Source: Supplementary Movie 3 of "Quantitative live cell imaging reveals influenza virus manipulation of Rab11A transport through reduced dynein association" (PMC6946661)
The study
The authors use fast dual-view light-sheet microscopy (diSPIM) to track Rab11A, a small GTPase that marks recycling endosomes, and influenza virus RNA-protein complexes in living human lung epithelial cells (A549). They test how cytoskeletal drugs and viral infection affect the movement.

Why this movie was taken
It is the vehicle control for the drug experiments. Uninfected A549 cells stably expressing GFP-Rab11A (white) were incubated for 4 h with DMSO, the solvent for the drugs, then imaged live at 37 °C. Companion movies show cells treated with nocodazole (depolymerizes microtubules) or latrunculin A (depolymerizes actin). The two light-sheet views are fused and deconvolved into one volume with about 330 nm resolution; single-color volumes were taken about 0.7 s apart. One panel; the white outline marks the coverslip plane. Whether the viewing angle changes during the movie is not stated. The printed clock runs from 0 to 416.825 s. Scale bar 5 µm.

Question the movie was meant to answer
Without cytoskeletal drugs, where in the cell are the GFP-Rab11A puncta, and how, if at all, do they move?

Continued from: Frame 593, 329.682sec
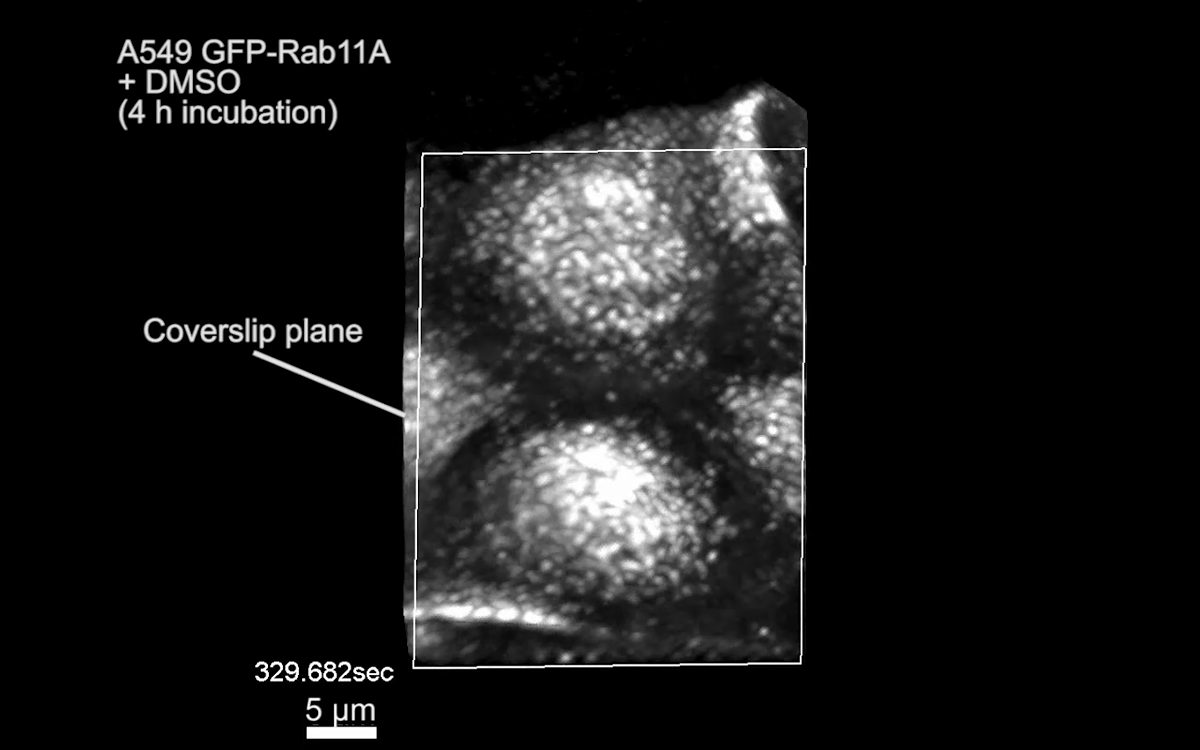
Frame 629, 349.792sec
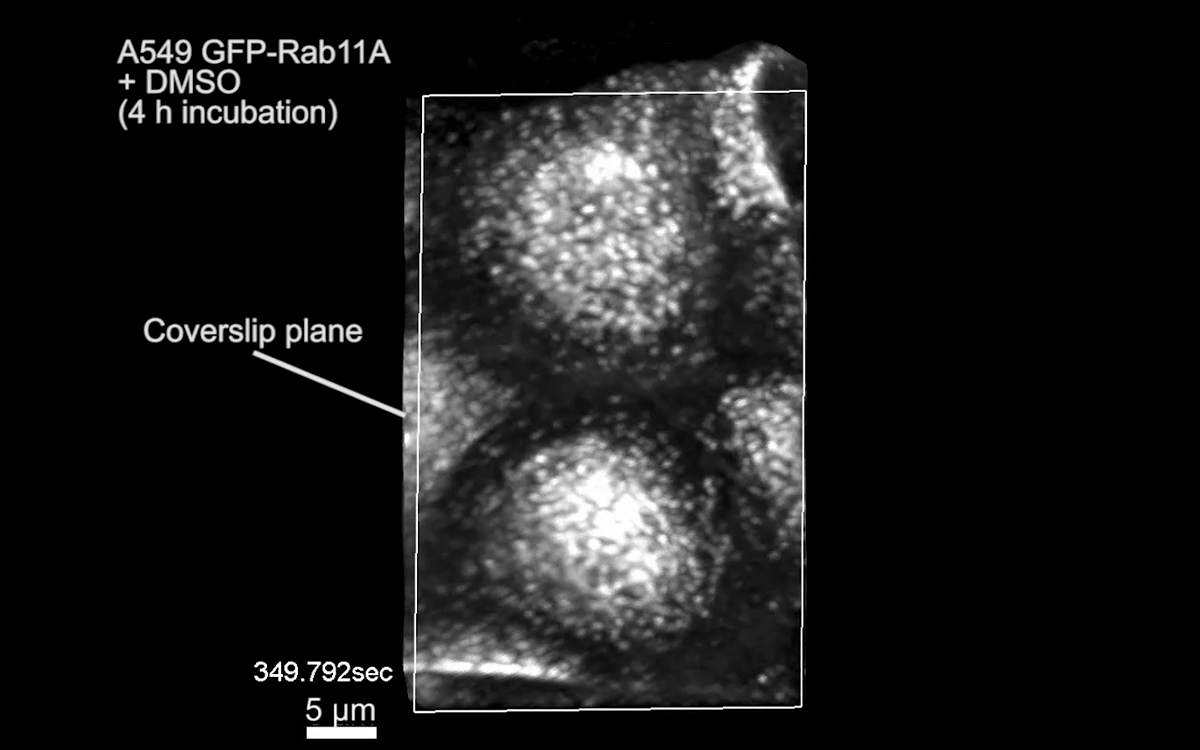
The cells keep their central Rab11A pools in place while endosomes rearrange at the margins, where linear arrangements now appear. On the lower cell's flank facing the neighbour, a streak takes shape along the margin at about 336–340 s, reaching about 4 µm, then breaks into segments within 2–3 s. By 350 s the signal there looks more like a broken row of puncta. This could be a tubular carrier that breaks up or endosomes lined up on a microtubule or cortical actin bundle; neither track is labelled, and I cannot follow a punctum convincingly along it.

As the view opens further, the lower cell's core looks less solid, with dark gaps between bright patches by 350 s. Like the upper cell's group, it is probably a dense crowd of endosomes, so stacking along the line of sight accounted for some of its solid look. It stays denser than the upper cell's pool, and neither pool visibly spreads.

The upper group and the isolated punctum both keep their places, the latter with undiminished brightness after more than 4.5 min, so local retention still coexists with reshuffling.

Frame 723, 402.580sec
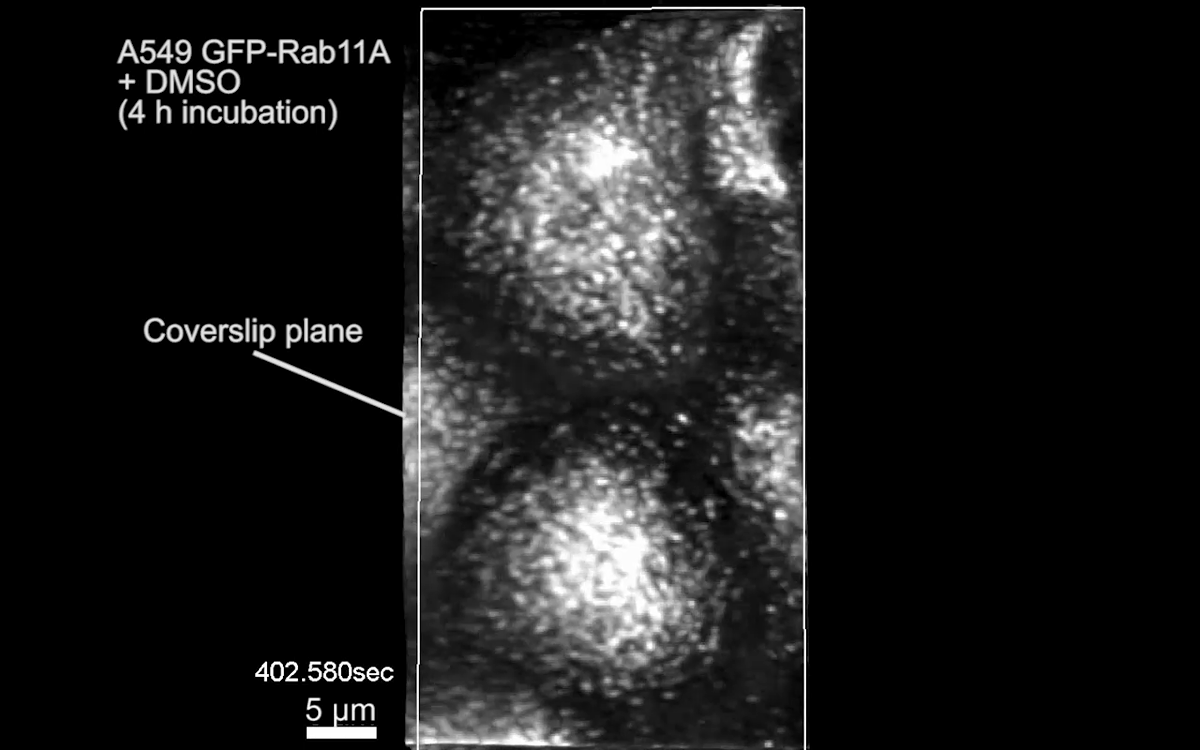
The cells hold their Rab11A pools in the same places for another 50 s while endosomes travel at their margins, and slowing rotation makes this travel easier to see. Along one flank of the lower cell, a faint row of puncta curves between its core and the neighbour at about 386–393 s. One punctum can be followed along this arc for about 3.5 µm from 388 to 399 s, at about 0.3 µm/s, while coverslip-relative landmarks barely shift. A second leaves from near the same place at about 396 s. Repeated travel along one path fits a shared microtubule or actin bundle, but neither is labelled. By 402 s many puncta in all cells look elongated the same way, which suggests a viewing effect.

The lower cell's dense core persists while its gaps and bright patches shift, fitting a crowd of moving endosomes, and the upper cell's small bright group also keeps its place. A bright punctum beyond the core's far margin holds its position from about 393 to 402 s, perhaps tethered.

The bright line now borders a broader patch of puncta at the volume's edge, so it is probably where that edge cuts a neighbour, and not simply the neighbour's own upper margin.

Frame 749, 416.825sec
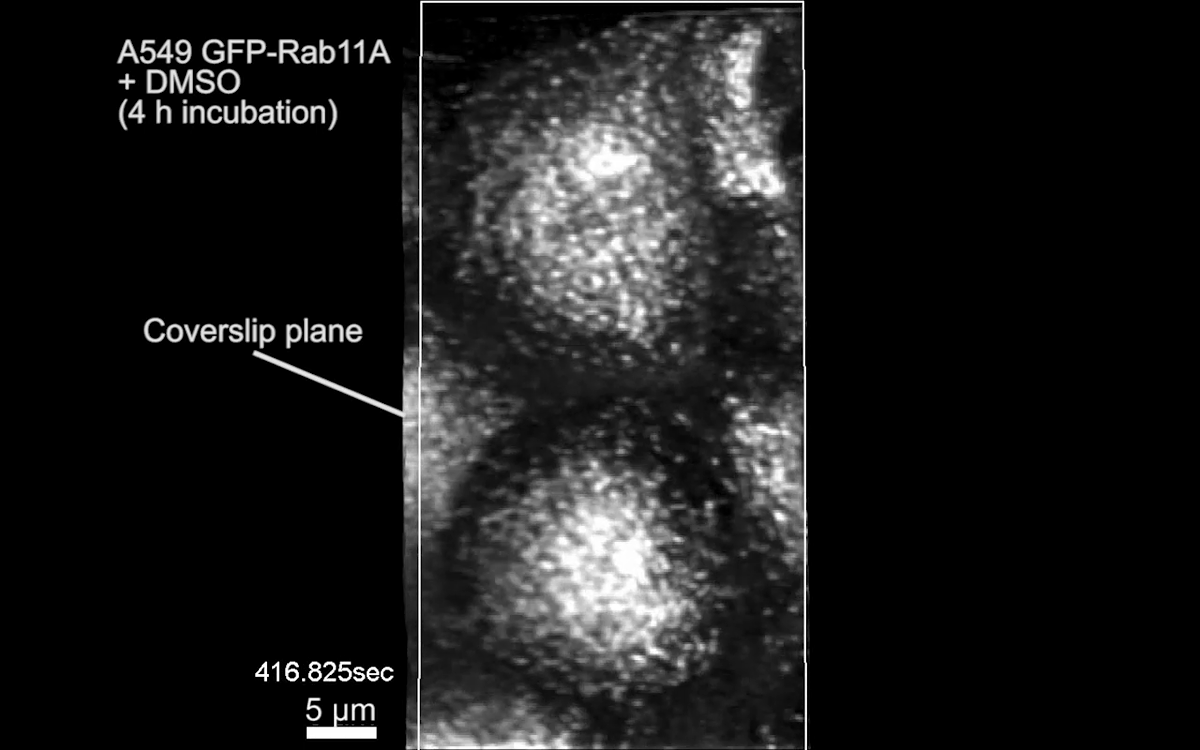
The cells end the movie with their Rab11A pools in the same places, and with the view almost steady, rotation can no longer explain much of the reshuffling. About 70% of crowded puncta but only about half of those at the lower cell's far margin keep a match within 0.3 µm after 3 s, so peripheral endosomes are probably the more mobile. On the lower cell's flank, a second punctum completes a run of nearly 4 µm between 396 and 411 s, at about 0.3 µm/s, along the arc another had just used. Motors remain unresolved.

The upper cell's bright group persists, and a dark gap less than about 1 µm wide opens within it from about 412 s. Endosomes may be rearranging around another organelle, or crowding may simply have loosened there. At this pool's near edge, a linear row about 4 µm long remains recognisable for the full 14 s while its beads change. This could also be endosomes on a shared track, possibly a microtubule, but no track is labelled.

The bright punctum beyond the lower core dims to about half its peak yet stays in place to the end, so it is probably a held endosome, perhaps losing membrane or partly overlapping another earlier. Neither pool disperses or collapses over nearly 7 min, which supports balanced traffic as the control state.

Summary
Rab11A marks recycling endosomes, which in other cells travel on microtubules through dynein and kinesins and can engage cortical actin through myosin V (PMC4071412). In these uninfected DMSO-treated cells, both main Rab11A pools kept their places for 417 s while puncta within and around them turned over gradually. Volumes are about 0.84 s apart. After about 3 s, roughly 65–75% of crowded puncta and 50–65% of sparse ones in the more top-down views still had a match within 0.3 µm, against about 25% and 15% by chance. Many endosomes therefore pause for seconds while others move on. At the lower cell's margins, some run 2.5–4 µm at about 0.15–0.3 µm/s on average. Edge-on views at 207–215 s placed endosomes up to roughly 6 and 8 µm above the glass, mostly high in the cell body. The starting view returns at the end with nearly the same layout. Both main cells are about 12% dimmer, probably from bleaching; the lower core looks more reduced partly because it was saturated at the start.

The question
Location is clear: puncta fill the cell bodies, densest in the lower cell's core and a smaller group in the upper cell, with sparse puncta at the margins and next to the glass. Movement is also visible. Runs go inward (8–22 s), outward (30–48 s) and along the margin (388–411 s), where two puncta used the same path, while other endosomes pause. In the crowded bodies, individual paths remain unresolved, and 0.84 s sampling can miss faster runs. In the companion nocodazole movie, puncta crowd the basal cell edges and the pattern changes more slowly: its correlation over about 3 s is roughly 0.94, against 0.77–0.79 in these cell bodies and 0.58 at the lower cell's far margin. This supports a need for microtubules, though it compares different cells. The latrunculin movie is displayed too differently for the same comparison. No motor is identified.

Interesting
First, the two cells arrange Rab11A differently, one with a dense core and the other with a broad population and a small bright group about 7 µm above the glass. This could reflect cell-cycle stage, centrosome position or local traffic; I am moderately sure of the difference. Centrosome and nuclear markers in many cells would test it.

Second, a few puncta seem held in place. An isolated one can be followed from about 67 to 368 s, including through the edge-on view, about 2.5 µm above the glass and within about 0.8 µm sideways. It could be tethered to actin, as proposed for myosin Vb (PMC2533098), or be debris on the cell. Labelled actin, myosin V perturbation and cargo labelling would help.

Third, ring-like Rab11A arrangements appear beside the lower core at about 87–92 s and in the upper pool at the end, where its bright group also surrounds a dark gap. Rab11A could surround an enlarged endosome or a lamellar body, but puncta aligning by chance or deconvolution are plausible; my confidence is low. Raw single planes, organelle markers and electron microscopy would decide.

